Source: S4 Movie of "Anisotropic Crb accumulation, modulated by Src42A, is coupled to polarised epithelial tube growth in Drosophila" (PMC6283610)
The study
The authors examine how tube length is controlled in the Drosophila embryonic tracheal system, looking at the apical polarity protein Crumbs (Crb) and the kinase Src42A in cells of the dorsal trunk (DT), the main tracheal tube.

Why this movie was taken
It is one of a set of FRAP recordings at longitudinal cell junctions (LCJs, roughly parallel to the tube axis) or transverse ones (TCJs), in control and Src42A-downregulated embryos. Here a live stage 16 embryo, lateral view, expresses dominant-negative Src42A in tracheal cells (btlGal4-UASSrc42A-DN; CrbGFP-C). The single grey channel is CrbGFP, a functional knock-in. One LCJ was laser-bleached after several pre-bleach scans (10 per Methods); the caption says a white arrow marks it, but none is evident in the first and last frames. Frames are average projections of 4 sections of 1 µm, 63x objective. Post-bleach scans were every 10 s for 10 min; the file has 50 frames, so exact timing is unsure. No clock or scale bar is visible.

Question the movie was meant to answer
How does CrbGFP signal at a bleached longitudinal junction behave over time when Src42A activity is reduced?

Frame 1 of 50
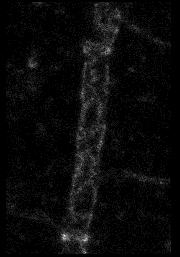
The dorsal trunk is an epithelial tube one cell thick, with each cell's apical face lining the lumen. Crumbs, a transmembrane apical protein, concentrates in the subapical region around cell borders, so CrbGFP outlines the apical faces. In other work, Crumbs promotes apical membrane growth, and Src42A is needed for the tube to elongate along its axis. Dominant-negative Src42A should reduce that kinase's activity in these tracheal cells.

Bleaching a longitudinal junction destroys its fluorescence but leaves the protein in place. Any recovery would require unbleached CrbGFP to arrive, by diffusion along the membrane or by delivery from recycling or newly made pools, while bleached molecules leave. The test is how readily Crumbs is exchanged there when Src42A is impaired.

Here the trunk is continuous and the cells still hold CrbGFP apically: a faint mesh of borders encloses darker apical faces, some drawn out along the tube. The strongest CrbGFP lies in paired spots at both ends of this stretch, probably the rings of fusion cells joining neighbouring segments, cut at their two sides. Fainter side branches carry it too. No junction is clearly depleted, consistent with a pre-bleach state, though the weak, grainy signal makes single borders hard to judge.

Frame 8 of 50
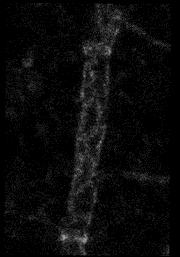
The tracheal cells keep CrbGFP in essentially the same apical pattern over this interval. The cell borders, the rings at the two probable fusion points and the side branches all persist, and the trunk neither lengthens nor bends detectably. No longitudinal junction shows a sharp loss of signal that lasts from frame to frame. The faint border arching over the mid-trunk apical face becomes harder to trace, but in signal this grainy that could be flicker or a slight focus shift, so I would not call it the bleached junction.

This fits the planned pre-bleach scans. A steady pattern does not mean Crumbs is immobile: molecules could be entering and leaving each border at equal rates, and only bleaching would expose that exchange. The rings look slightly dimmer by the end, possibly from repeated scanning, which would matter when judging any later recovery. The spot outside the trunk shifts a little and fades, and its identity is unclear.

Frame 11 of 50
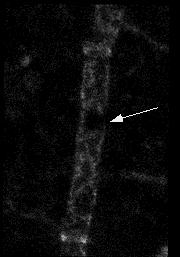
The laser has now removed the fluorescence of CrbGFP along a longitudinal border in the mid-trunk, so labelled and unlabelled Crumbs can be told apart there for the first time. The loss is abrupt: this border, which flanked an apical face, was still traceable one scan earlier and is now a dark gap at the arrow, down to about background. Ten steady scans came before it, matching the planned pre-bleach series, and the arching border's earlier fading was indeed not the bleach.

The cells look intact. The trunk keeps its outline, with no recoil or opening, so the junction was probably bleached rather than cut. CrbGFP remains on the border's stumps and in the fusion rings. The bleach reached beyond its target, however: the transverse border that meets the junction lost nearly two thirds of its signal, the apical face darkened, and the longitudinal border directly across the tube lost about a third. Less labelled Crumbs is therefore left nearby to refill the gap, and the border opposite is not an untouched reference. Refilling inward from the stumps would suggest lateral diffusion; even refilling would favour vesicle delivery. Neither can be judged yet.

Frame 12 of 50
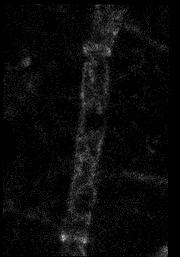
The bleached junction has not visibly regained CrbGFP one scan later, probably about 10 s if the planned interval holds. The dark gap keeps roughly its size, and its edges stay distinct against the labelled stump on one side and the apical mesh on the other, so little unbleached Crumbs has spread in from its neighbours. This argues against a large, very fast-moving pool and against GFP simply blinking back on after the flash. It does not show that Crumbs is immobile, because a membrane protein held in junctional complexes, or resupplied by recycling, would be expected to need minutes rather than seconds.

The surrounding cells keep CrbGFP in the fusion rings, in the side branches and along the rest of the trunk, while the border directly across the tube stays about a third weaker than before the flash. The trunk remains continuous, which further supports bleaching without wounding. The small brightness changes along the other borders are within scan-to-scan flicker. Whether reduced Src42A activity alters the exchange needs later scans and the control recording.

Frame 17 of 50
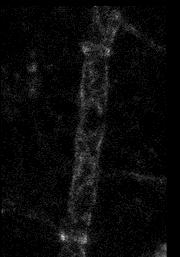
Crumbs begins to return to the bleached junction, but only slightly. Over five more scans, probably about 50 s, the gap persists in every frame and no continuous CrbGFP border re-forms, yet its average signal climbs from near background to a little over a tenth of the pre-bleach level. The rest of the trunk does not brighten over these scans, so a general focus change is unlikely to explain the rise. By the end the gap's margins look less sharp. The oblique streak at one stump is border that survived the flash, so the new signal has to be sought inside the gap itself, where it is still too faint to separate lateral diffusion from vesicle delivery.

The fusion rings keep their CrbGFP and the partly bleached border across the tube holds its reduced level, so the deficit remains local. Most Crumbs at this junction is evidently not replaced within the first minute, but without the control this cannot be attributed to reduced Src42A activity.

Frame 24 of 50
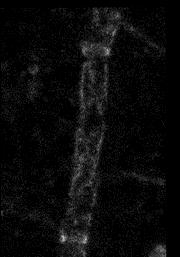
Crumbs keeps returning to the bleached junction at a slow, steady pace, though about three quarters of it is still unreplaced, probably a little over two minutes after bleaching if scans are 10 s apart. The gap remains dark to the eye and no continuous CrbGFP border spans it, but its signal rises over these scans from roughly 15% to about 25% of the pre-bleach level. The surviving streak at one stump does not advance, so the gain is not that stump growing. The two ends of the gap are slightly brighter than its middle, as lateral spread of Crumbs from the stumps would produce, but the difference is close to the noise.

The trunk as a whole is no brighter than it was before the bleach, and the same cells keep CrbGFP on their other borders, so neither a general focus change nor fading explains the partial refilling. Most Crumbs here therefore exchanges over minutes, perhaps because it is anchored in junctional complexes or because delivery is limited. Whether Src42A loss is responsible still depends on the control.

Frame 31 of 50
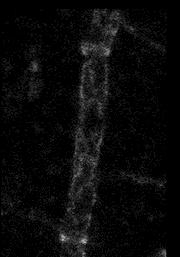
Crumbs has now clearly started to repopulate the bleached junction, which holds about 40% of its earlier CrbGFP signal, probably a little over three minutes after the bleach. Faint, broken signal appears between the two stumps in the later scans. It stays dimmer than the stumps, and much of it lies toward the tube's outer edge rather than exactly where the border ran before. Through most of this stretch the ends of the gap are ahead of its middle, which modestly favours Crumbs spreading in from the stumps, without excluding vesicle delivery.

Part of the gain comes as a step in the later scans, when the trunk also shifts slightly, and the tube's side border further up has brightened somewhat, so a small focus change probably adds to it. It cannot account for all of it, because refilling had already been under way for over two minutes and the gap gains far more than unbleached borders do. The fusion rings keep their CrbGFP and the trunk holds its shape, so the epithelium is intact.

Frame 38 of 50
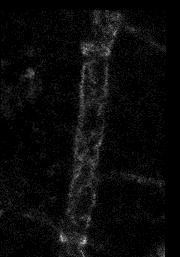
Crumbs holds at a partly refilled level at the bleached junction, probably about four and a half minutes after the bleach. The gap carries a little over 40% of its pre-bleach CrbGFP, hardly more than at the start of this interval, so exchange has slowed after the earlier rise. In the later scans, faint CrbGFP traces much of the tube edge between the two stumps, more continuously than before. The middle of the gap has caught up with its ends, so the distribution no longer points to a route; lateral diffusion and vesicle delivery both remain possible.

The refilling is uneven across the tube: along the tube's outer edge the signal approaches its former strength, while the original line of the border holds only about a quarter. A small outward shift of the border or of the focal plane could do this. Other side borders also sharpen, but by much less than the gap has gained, so new Crumbs is still the better reading. The border across the tube, itself partly bleached, regains little. The trunk keeps its shape, and any effect of Src42A still needs the control.

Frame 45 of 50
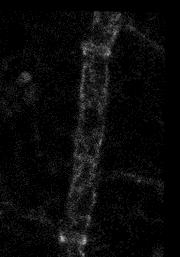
The bleached junction gains no further clear CrbGFP over this interval, holding at a little over 40% of its pre-bleach level, probably about five and a half minutes after the bleach. Faint, intermittent signal links the two stumps. It remains weaker than the border across the tube, although that border itself still carries only about three quarters of its earlier signal. The earlier refilling is retained rather than lost, so it was not a passing focus fluctuation.

A plateau is what would be expected if a readily exchanging part of the Crumbs pool has already been replaced, leaving the rest anchored in junctional complexes or supplied very slowly. The scan-to-scan noise would also hide a continuing slow rise, so the plateau may not be the end point. The trunk stays intact, while the spot beside it drifts independently and so probably belongs to another tissue. A role for reduced Src42A activity still requires the control.

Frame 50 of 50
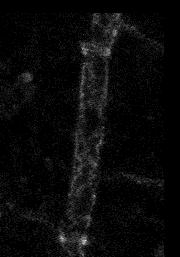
Crumbs ends the recording about half replaced at the bleached junction, probably about six and a half minutes after the bleach if scans are 10 s apart. The signal between the two stumps is still faint and varies from scan to scan, but its average, close to 50% of the pre-bleach level, is if anything slightly above the preceding plateau, so slow exchange may be continuing. The original line of the border is less filled, at about 30%, than the tube edge beside it. The stumps and the fusion rings keep their label, so the remaining deficit is still local.

Across the movie, this fits a Crumbs population that exchanges over minutes and incompletely, with a substantial part perhaps held in junctional complexes or poorly resupplied. The ends of the gap filled slightly ahead of its middle early on, a weak sign of lateral spread that does not exclude vesicle delivery. If Src42A normally promotes Crumbs turnover at longitudinal junctions, weak recovery would be expected here; slow exchange in any tracheal cell would look the same, so measured control curves must decide.

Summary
The dorsal trunk is an epithelial tube whose cells concentrate Crumbs in the subapical region around their borders [PMC5517075]. In other work, Crumbs promotes apical membrane growth and Src42A is required for cells to expand along the tube axis [PMC6333334]. Here, dominant-negative Src42A should lower kinase activity while CrbGFP reports Crumbs. Through frame 10, the cells held a stable CrbGFP pattern. At frame 11, bleaching made CrbGFP at one mid-trunk longitudinal border non-fluorescent without opening the tube; it also took most of the adjoining transverse border and about a third of the signal on the border opposite. Relative to the rest of the trunk, the gap then refilled slowly: to about 12% of its earlier signal in the first minute (frames 13 to 17), about 25% by frame 24, a little over 40% by frames 32 to 45, and about 50% by frames 46 to 50, some six and a half minutes after bleaching if scans were 10 s apart. Crumbs there therefore exchanges over minutes, and about half had not been replaced by the end, perhaps because it is anchored or poorly resupplied.

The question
The movie answers partly. After bleaching, CrbGFP at this longitudinal junction recovers slowly and incompletely, to roughly half its pre-bleach level. The original line of the border regains only about 30%, while the tube edge beside it nearly returns to its former strength, so a small shift of border or focus makes the exact value uncertain. Focus alone does not explain the rise, because unbleached borders brighten much less. The bleached longitudinal junction in the control recording (S2) also refills slowly, to about 45% by frames 33 to 40 and about 60% by its last frames. It is somewhat ahead early, but the difference between these two single junctions is small, and scan intervals may differ, so this pair does not show that reduced Src42A activity slows exchange. Nor does the movie settle whether Crumbs arrives by diffusion or vesicles.

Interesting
1. In the first three minutes the ends of the gap filled slightly ahead of its middle; later the middle caught up. This could be Crumbs spreading along the membrane from the stumps, or simply an uneven bleach. Confidence is low, as the difference is near the noise. Bleaching longer and shorter stretches would help: diffusion from the ends should slow with length, local delivery should not.

2. The border just beyond one stump had a slight bend before the bleach that sharpened into a kink with concentrated CrbGFP from about frame 27 and stayed. This could be a vertex between cells being pulled, a Crumbs cluster, or a focus change revealing an existing corner. The kink is fairly certain, its cause is not. Deeper stacks with E-cadherin would tell.

3. The probable fusion cells keep about twice as much CrbGFP, on average, as the trunk around them throughout. Their rings may hold a stable Crumbs pool, or simply have more membrane packed into the section. FRAP of the rings, with a fusion-cell marker and a general membrane marker, would separate these.

4. A CrbGFP-channel spot beside the trunk moves relative to the tube, first toward one end and then the other, while the trunk's length is unchanged. It could be another Crumbs-expressing epithelium sliding past, or an autofluorescent wandering cell. Imaging embryos without GFP and adding tissue or haemocyte markers would test this.

